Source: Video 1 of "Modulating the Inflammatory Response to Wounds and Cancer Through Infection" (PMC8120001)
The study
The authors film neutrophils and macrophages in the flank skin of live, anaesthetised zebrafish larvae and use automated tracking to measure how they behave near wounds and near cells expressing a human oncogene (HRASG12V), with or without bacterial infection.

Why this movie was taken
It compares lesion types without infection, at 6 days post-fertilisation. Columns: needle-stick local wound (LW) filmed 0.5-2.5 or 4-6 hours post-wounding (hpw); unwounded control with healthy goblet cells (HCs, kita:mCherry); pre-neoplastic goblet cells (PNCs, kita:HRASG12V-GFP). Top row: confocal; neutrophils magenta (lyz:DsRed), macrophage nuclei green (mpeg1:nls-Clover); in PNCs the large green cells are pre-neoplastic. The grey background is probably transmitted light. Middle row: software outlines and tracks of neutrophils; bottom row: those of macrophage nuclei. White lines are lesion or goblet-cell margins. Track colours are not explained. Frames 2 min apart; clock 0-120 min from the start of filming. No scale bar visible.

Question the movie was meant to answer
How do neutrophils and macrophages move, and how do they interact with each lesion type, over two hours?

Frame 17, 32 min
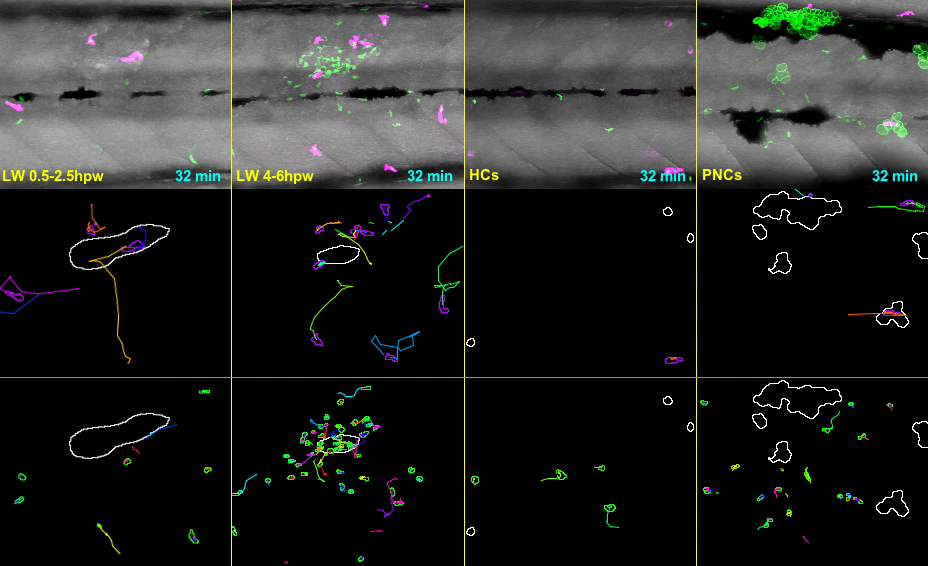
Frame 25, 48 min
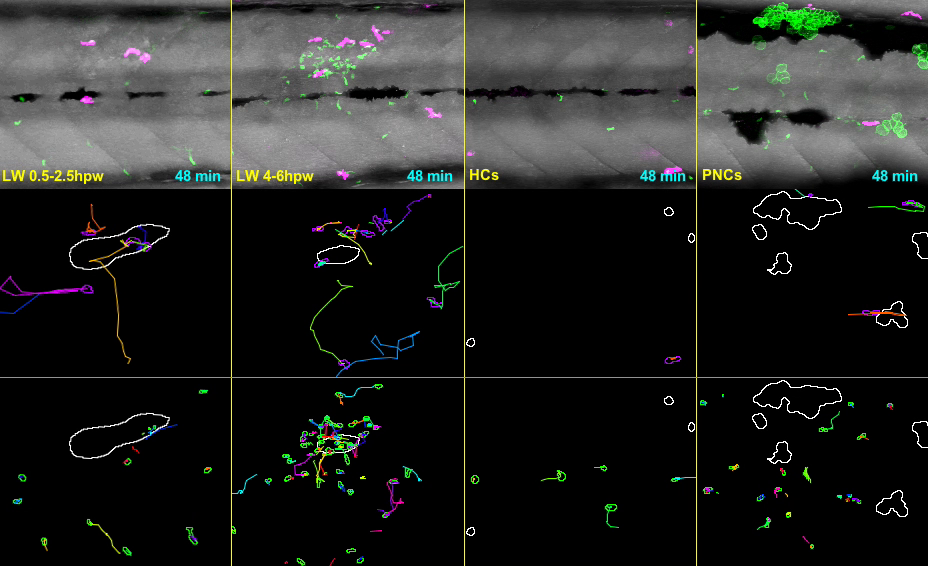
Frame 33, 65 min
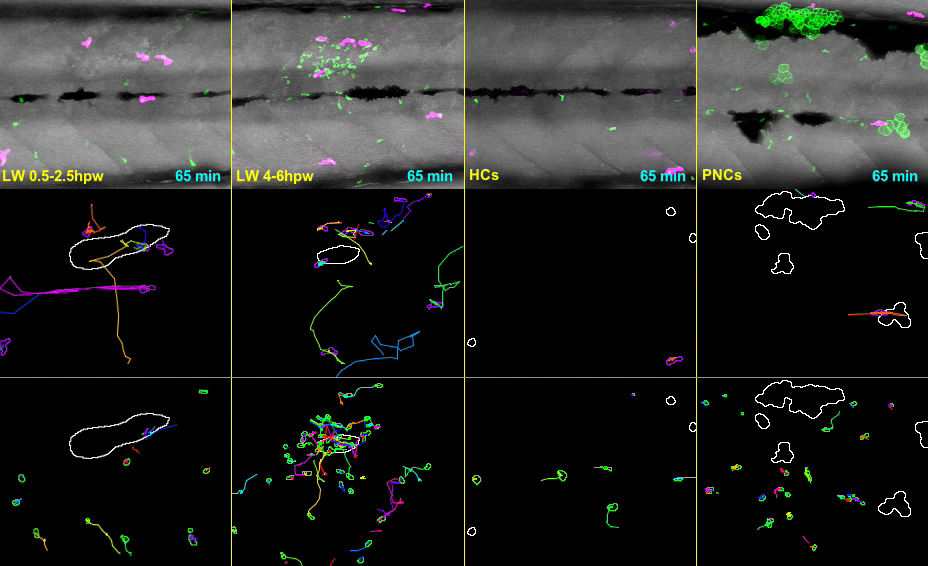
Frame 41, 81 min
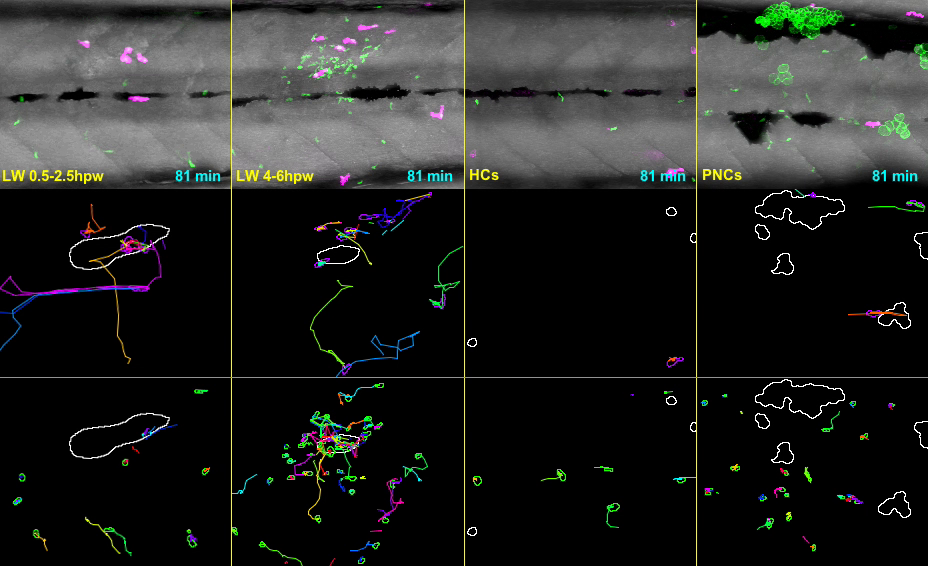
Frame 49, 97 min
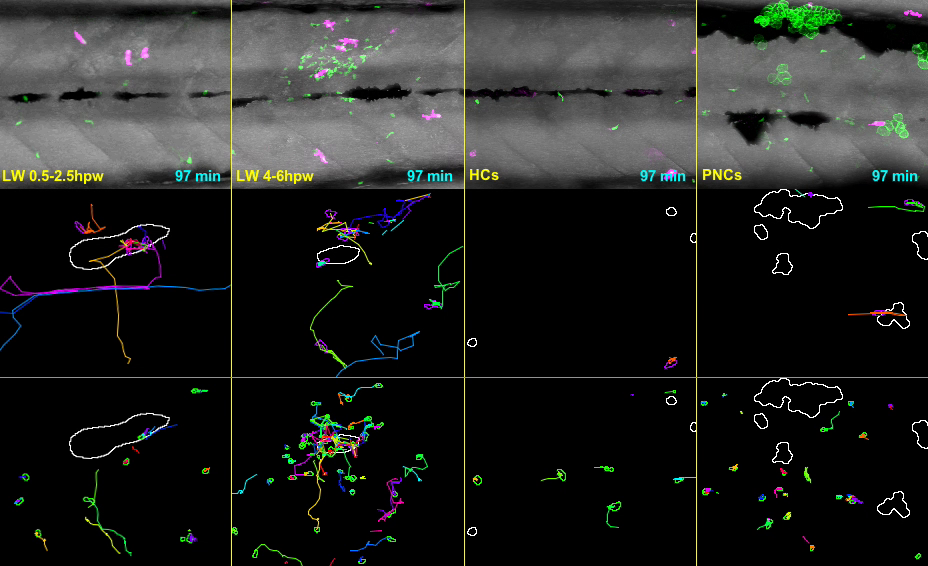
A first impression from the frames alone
A wound neutrophil comes out toward the midline just before the midline neutrophil turns and enters along the same spot. In the frames, one of the two neutrophils in the wound crosses the margin by 63-65 min and sits outside the tip, directly above the neutrophil shuttling on the midline. At 67 min that shuttler, which had reversed at almost the same midline position at 53 min, turns dorsally. Its path at 71-75 min passes close to where the excursion cell had stood, and it ends beside the pair by 79-81 min, while the excursion cell is also back inside. The later passer-by crosses this position at 81-85 min with no neutrophil outside, and does not turn. Inference: the excursion may have brought a short-range neutrophil-derived cue, such as leukotriene B4, within reach of the shuttler, so the outgoing cell acted as a recruiter. The notes treat the exit and the turn as separate events. It is a single coincidence, and an anatomical opening, such as a vertical myoseptum, could guide both cells.

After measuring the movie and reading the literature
One neutrophil steps out as another enters
In a fresh zebrafish skin wound one neutrophil briefly stepped out just before another turned in from the body midline, but in two wounds 5 of 8 such entries had no neutrophil outside beforehand, so the idea that the first cell called in the second is not supported.

A few neutrophils patrol a fresh needle wound while others shuttle along the nearby midline. The reader saw one wound cell step out just before a shuttler turned in, and proposed that the first recruited the second. No test of cause is possible here: there is no inhibitor, no reporter, no depth, and only 2-min sampling.

What is seen, once, is real. One of two overlapping wound neutrophils is mostly outside the margin at 63 min, wholly outside at 65 and back at 67. The midline cell pauses near x=147 at 63-65 min, heads dorsally at 67, and reaches the wound tip by 75, making three wound cells. Two details change: the outgoing cell is already back in the first frame of the turn, and it stood about 28 um to the side.

A recruiter should come closer to its recruit. At 63 min the outgoing cell was actually farther from the midline cell (39 px) than its partner (34 px); at 65 min it was 32 against 35 px. The nearest gap was 29 px when the same shuttler reversed at 53 min, and 32-33 px on two later passes without a turn.

Counts over two sterile wounds also go against it. Of 8 midline-to-wound entries, 5 had no other neutrophil more than half outside in the preceding two frames; in one, at 8-16 min in Video 2, no neutrophil was visible in the wound at all. Three entries, including the reported one, did follow an exit, two with ambiguous identities. A cell was outside just beforehand in 26 of 63 frames with a midline cell under the wound, a rough and inflated base rate that 3 of 8 does not exceed. In Video 2, three close exits brought no turn.

Evidence on the other side: the turn was the one visit of four that coincided with an excursion (chance about one in four), and the pause fits. Two of the five "no exit" entries are weaker, because a wound cell was faint at 24 min and another leaned slightly out at 43 min. A shared anatomical route remains possible; diagonal septum-like lines are visible in Video 2, but none was resolved along this path. The late-wound panel and healthy skin offered no test.

I favour chance overlap of ordinary traffic, for these two wounds only. The paper plots the turning track in Fig. 1B' and Fig. S1G but analyses only pooled cell-lesion measures. Bidirectional exploratory motility at zebrafish wounds is known, and described LTB4 or pioneer swarming centres on cells clustered or halted in damaged tissue.

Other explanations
(1) Shared anatomical route, about 14%. For: both cells used the right-hand end of the wound, and the entering centroid passed about 9 px from where the excursion cell stood; diagonal lines resembling myosepta are visible in Video_2 and the first entering cell moves diagonally beside them. Against: no line was resolved along the path in the main movie, two later passes went by, and the earlier entrant crossed at x about 115.
(2) Outgoing cell recruits by a short-range neutrophil cue such as LTB4, about 4%. For: order of events (1 of 1 excursion with a midline cell beneath) and the pause. Against: gap shortened by at most 2.7 px, cell already back at the turn, 5 of 8 entries without an exit, 3 exits without a turn. No reporter or inhibitor.
(3) A pulse of wound signal moving both cells, about 3%. For: near-simultaneous. Against: nothing else moves together; untested.
(4) Identity error, about 1%. Wound cells number two before and during, three after entry; which of the pair went out is not resolved.

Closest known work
Nearest: PMC6856356 (opened at passages): Cxcr2 promotes bidirectional, exploratory neutrophil motility and dispersal at zebrafish wounds. Same: neutrophils move out of and back towards wounds. Differs: no recruitment by the outgoing cell. What would be left as new is only the recruiter reading, which the counts do not support.
PMC7372224 (opened at passages): zebrafish LTB4 swarming, with signalling on contact with necrotic tissue or active neutrophils in the wound core. Same: neutrophils attract neutrophils. Differs: cluster in the core, not a cell outside.
PMC8298094 (opened at passages): swarms form round a rounded, stationary pioneer. Differs: the outgoing cell here is motile.
PMC3413999, PMC4661044 (abstract openings only): reverse migration. PMC10393954 (abstract opening only): LTB4 sensor.
No outgoing-recruiter paper appeared in five searches, which cover open papers only.

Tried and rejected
Closer approach during the excursion: at most 2.7 px in one frame. Drift: small. Moving margin: extents and lower edge fixed in 15 sampled frames; tracks broke the outline in a few, so the frame-1 margin was used. Septum along the path: none resolved. The outside measure finds visible cases: 1.00 for the excursion cell at 65 min and the entering cell at 75 min. Enrichment of exits before entries: none. The 4-6 hpw panel, viewed every fourth frame, shows one neutrophil near the midline leaving ventrally and no clear midline-to-wound entry, so no test. Video_4 control: two or so neutrophils, none on the midline in the frames viewed, so no test of turning without a wound. Video_2 E. coli panel and events after 112 min: too crowded or ambiguous. Videos 3, 5 and 6 not opened: no needle wound.

